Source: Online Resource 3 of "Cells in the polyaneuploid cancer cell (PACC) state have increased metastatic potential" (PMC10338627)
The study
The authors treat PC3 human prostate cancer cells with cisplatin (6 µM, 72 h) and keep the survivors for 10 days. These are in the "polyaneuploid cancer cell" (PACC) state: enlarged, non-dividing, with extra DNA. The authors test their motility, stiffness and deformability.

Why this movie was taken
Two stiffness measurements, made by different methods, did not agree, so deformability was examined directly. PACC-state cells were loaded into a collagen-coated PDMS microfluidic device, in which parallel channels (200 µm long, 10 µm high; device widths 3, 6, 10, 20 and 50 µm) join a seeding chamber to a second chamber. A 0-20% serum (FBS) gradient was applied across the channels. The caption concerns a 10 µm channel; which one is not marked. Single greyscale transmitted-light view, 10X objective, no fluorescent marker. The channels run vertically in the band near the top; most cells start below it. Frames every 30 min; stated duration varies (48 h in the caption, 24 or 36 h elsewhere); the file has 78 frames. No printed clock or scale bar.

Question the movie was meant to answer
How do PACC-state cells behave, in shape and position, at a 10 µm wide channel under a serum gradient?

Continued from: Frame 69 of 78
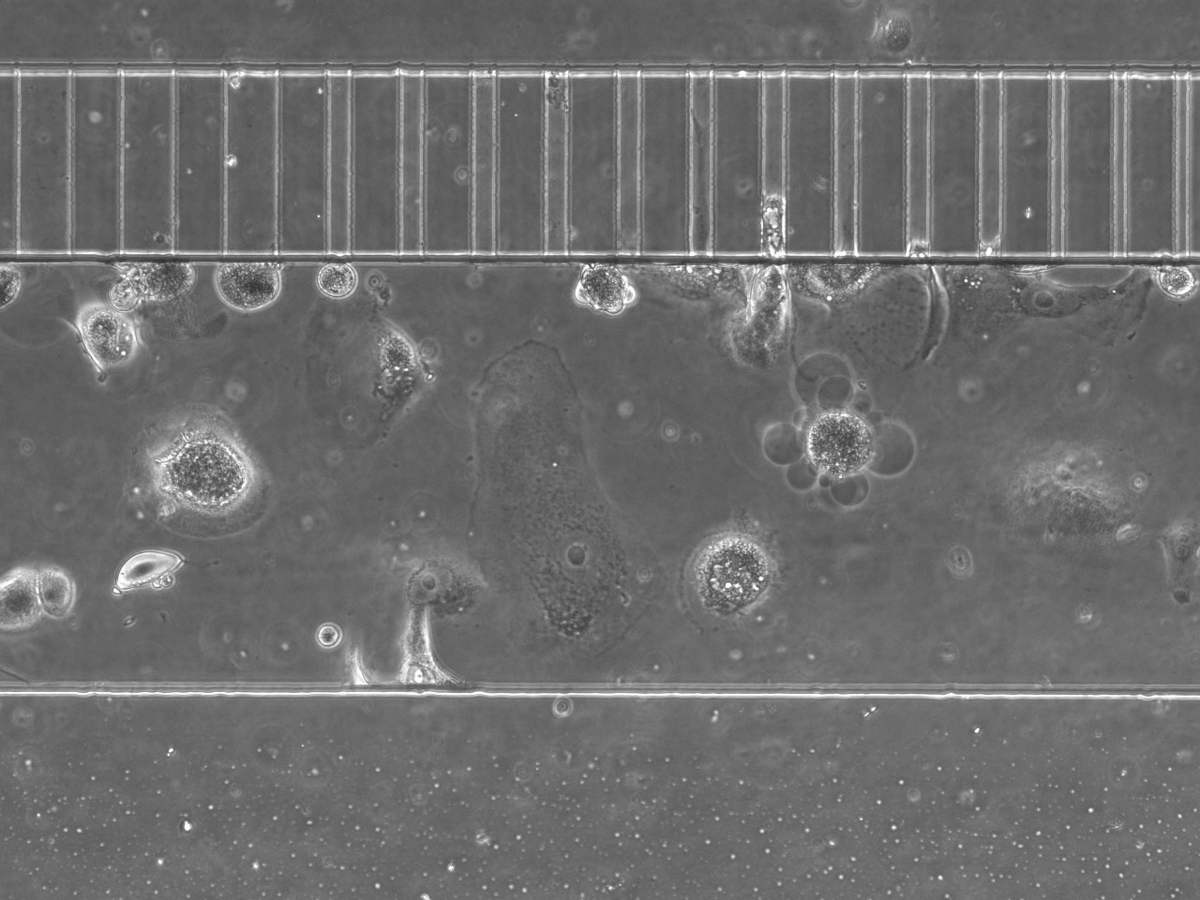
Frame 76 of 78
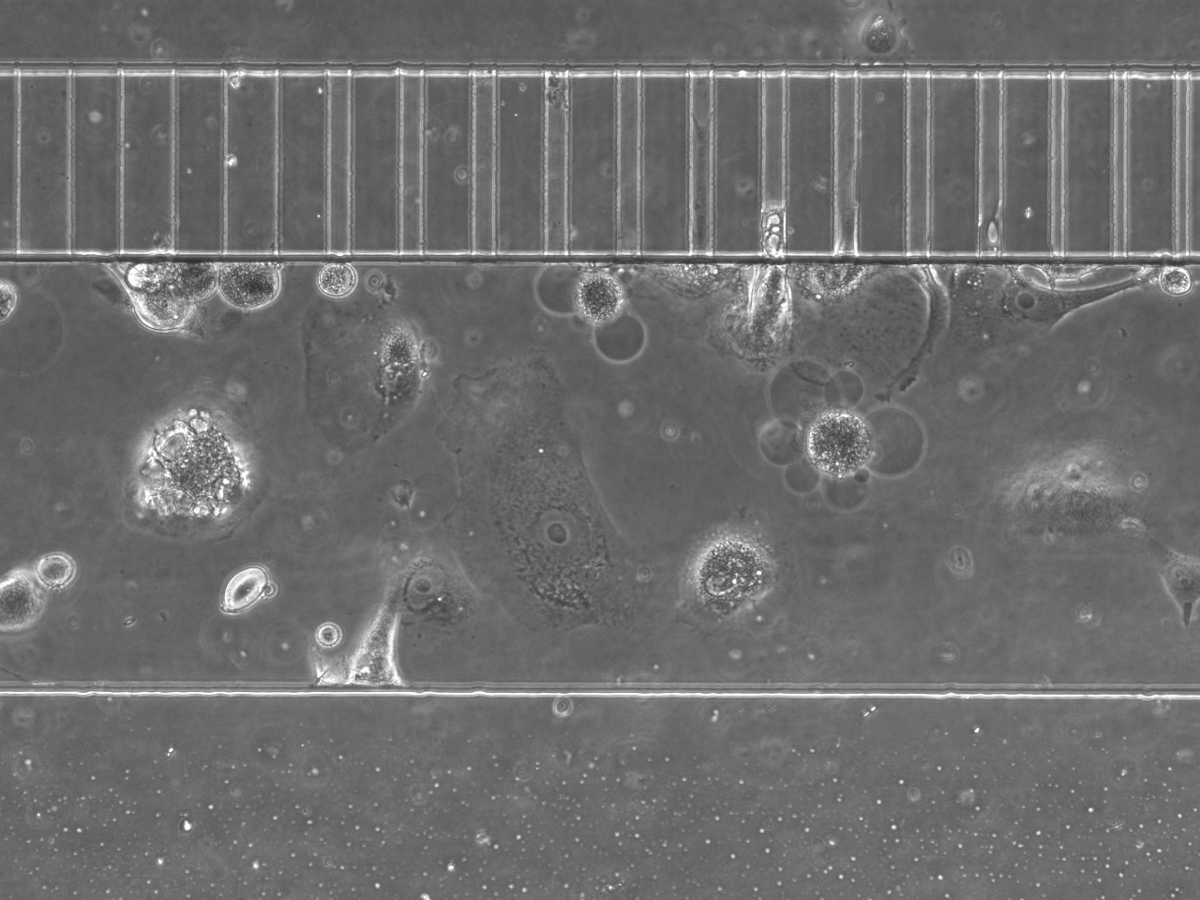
The vacuolated process in the 20 µm channel loses what it had regained, drawing back about 10–15 µm to roughly 65 µm, while its rounded compartments merge into fewer, larger ones. These are more probably vacuoles than surface blebs, because they lie within the process behind its front. The PACC-state cell is therefore not gaining ground. Nearby, one short process withdraws, another peaks at about 60 µm and ends near 50 µm as a slender, tapered form, and a new strand creeps along one wall of the channel that the piece had crossed. Their parent cells stay outside, so probing still outpaces bulk entry.

In the chamber, a smaller cell spreads, elongates, then pulls its body roughly 45 µm up to the mouths, consistent with front anchorage and rear retraction, but stops there. The cell with the ringed nucleolus shifts its nucleus another 30 µm, half sideways and half toward the channels, as its front broadens. These moves fit the serum direction without proving chemotaxis.

The blebbing mouth cell's small blebs are replaced within two hours by large, pale balloons, as in the dying skirted cell, so it is probably dying too; similar ballooning marks secondary necrosis after etoposide in other cells [PMC5216131]. The giant cell's body becomes lobed above its skirt; whether these are vacuoles, ruffles or early blebs is unclear.

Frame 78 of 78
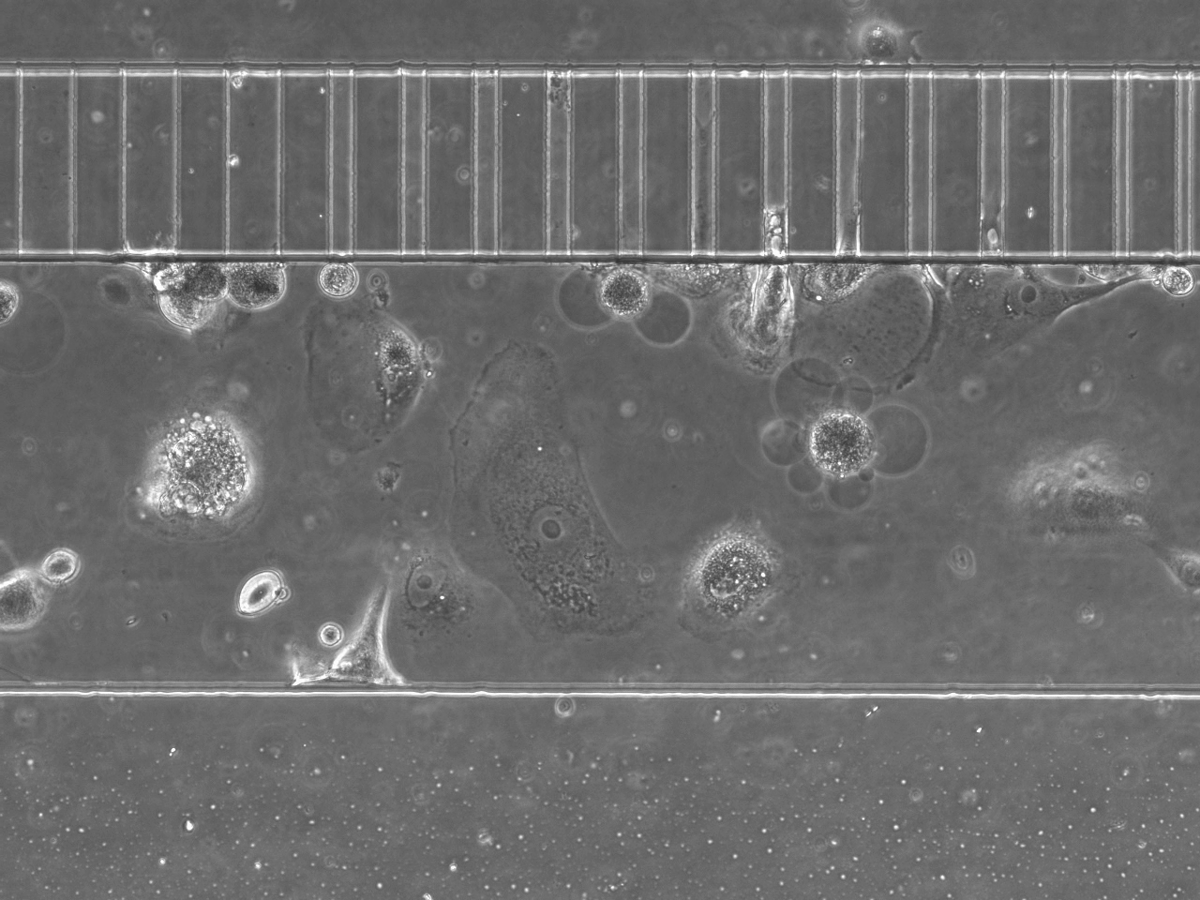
The PACC-state cells end as they have behaved throughout: their edges remodel readily, but no large body is visibly carried through a channel. The vacuolated process gains nothing in this last hour, the slender process nearby shortens slightly, and the thin sheet still stops about 155 µm in. The crossed piece puts out small ruffles again, so it can still form protrusions.

In the chamber, the cell with the ringed nucleolus rebuilds its front into a rounded tongue about 20 µm nearer the channels, while its opposite edge also spreads and the nucleus barely moves. The bright ring and its dark core still sit inside a paler disc about 45–50 µm across, so the ring outlines a very large nucleolus and the disc is the nucleus. Other flat cells show similar rings.

The giant cell's lobes shrink as its body rounds, unlike the expanding balloons of the dying cells, favouring reversible surface or vacuolar remodelling. The ballooned mouth cell turns and shifts about 25 µm, consistent with weak attachment. Incomplete passage could reflect poor anchorage, limited contraction or nuclear resistance; this movie cannot separate them.

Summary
These cisplatin-surviving PACC-state cells adhere to collagen and push out lamellae and processes, probably driven by actin. Actomyosin tension then either draws the body forward or tears a weak front loose. Times assume 30 min per frame.

Most cells began round. Many spread within hours, while others stayed round at the channel mouths. The giant chamber cell moved about 60 µm in an hour (by 4 h), lost all its arms by 5.5 h and never polarised stably again.

At the channels, protrusion ran ahead of bulk movement. One process crossed a roughly 20 µm channel at about 20 µm per hour, reached its far end by about 10.5 h and emerged by 12.5 h. Its near end let go by 27.5 h, and the crossed piece left the channel by 30 h. A second, thin sheet crept about 165 µm into another channel by 29 h and stayed near there. A third, blunt process reached roughly 110 µm by 14.5 h, then shortened to about 60 µm and filled with vacuole-like compartments. Two other cells ballooned and probably died. At 38.5 h edges were still remodelling, but no large body had visibly passed.

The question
Partly answered. PACC-state cells deform readily at their edges and partly in bulk. They flatten along entrances, extend long processes through roughly 20 µm channels (frames 9, 22, 52), and one piece crosses completely (frames 59–64), though whether it contains a nucleus is unclear. Three channels at one end measure about 10 µm wide. There, processes enter only about 45–50 µm and withdraw, and the bodies stay at the mouths (frames 24–60). So a 10 µm width admits a front, but few cells tried and none passed.

Direction is mixed. Some fronts and bodies shift toward the channels late, but early polarity often points elsewhere, and there is no gradient-free control or untreated cell in this device. In the authors' companion movie, captioned 20 µm, a bulky vacuole-laden cell does pass a channel that measures about 50 µm wide. Bulk passage is therefore possible with more room. Stiffness cannot be separated from adhesion or contractility.

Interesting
1. The crossed piece may be a cytoplasmic fragment or a smaller cell that released its tail (frames 56–64). It rounded up and still made small ruffles at the end. Cells without nuclei can migrate in one and two dimensions [PMC7500557], so motility does not decide. If it is a fragment, these cells could shed motile material through constrictions. Confidence is low either way. Nuclear and membrane labels, imaged through the crossing, would decide.

2. Several flat cells show a bright ring around a dark core; in the clearest one it sits inside a paler disc 45–50 µm across (frames 22, 59, 78). This is probably one very large nucleolus in a large nucleus, and the authors' open-dish PACC movie shows the same arrangement. It could reflect high ribosome production in growing cells or nucleolar stress after cisplatin. Confidence is moderate to high for the structure, low on its cause. DNA stain, fibrillarin or nucleophosmin staining and rRNA synthesis assays would test it.

3. Two cells formed large, pale balloons that did not visibly retract (frame 78), suggesting late, lytic-type death. Similar ballooning accompanies gasdermin E-driven secondary necrosis in other cells [PMC5216131]. It could be delayed drug damage or a response to the device. Confidence is moderate for death, low for mechanism. Propidium iodide, caspase reporters, pathway inhibitors and open-dish controls would distinguish these.

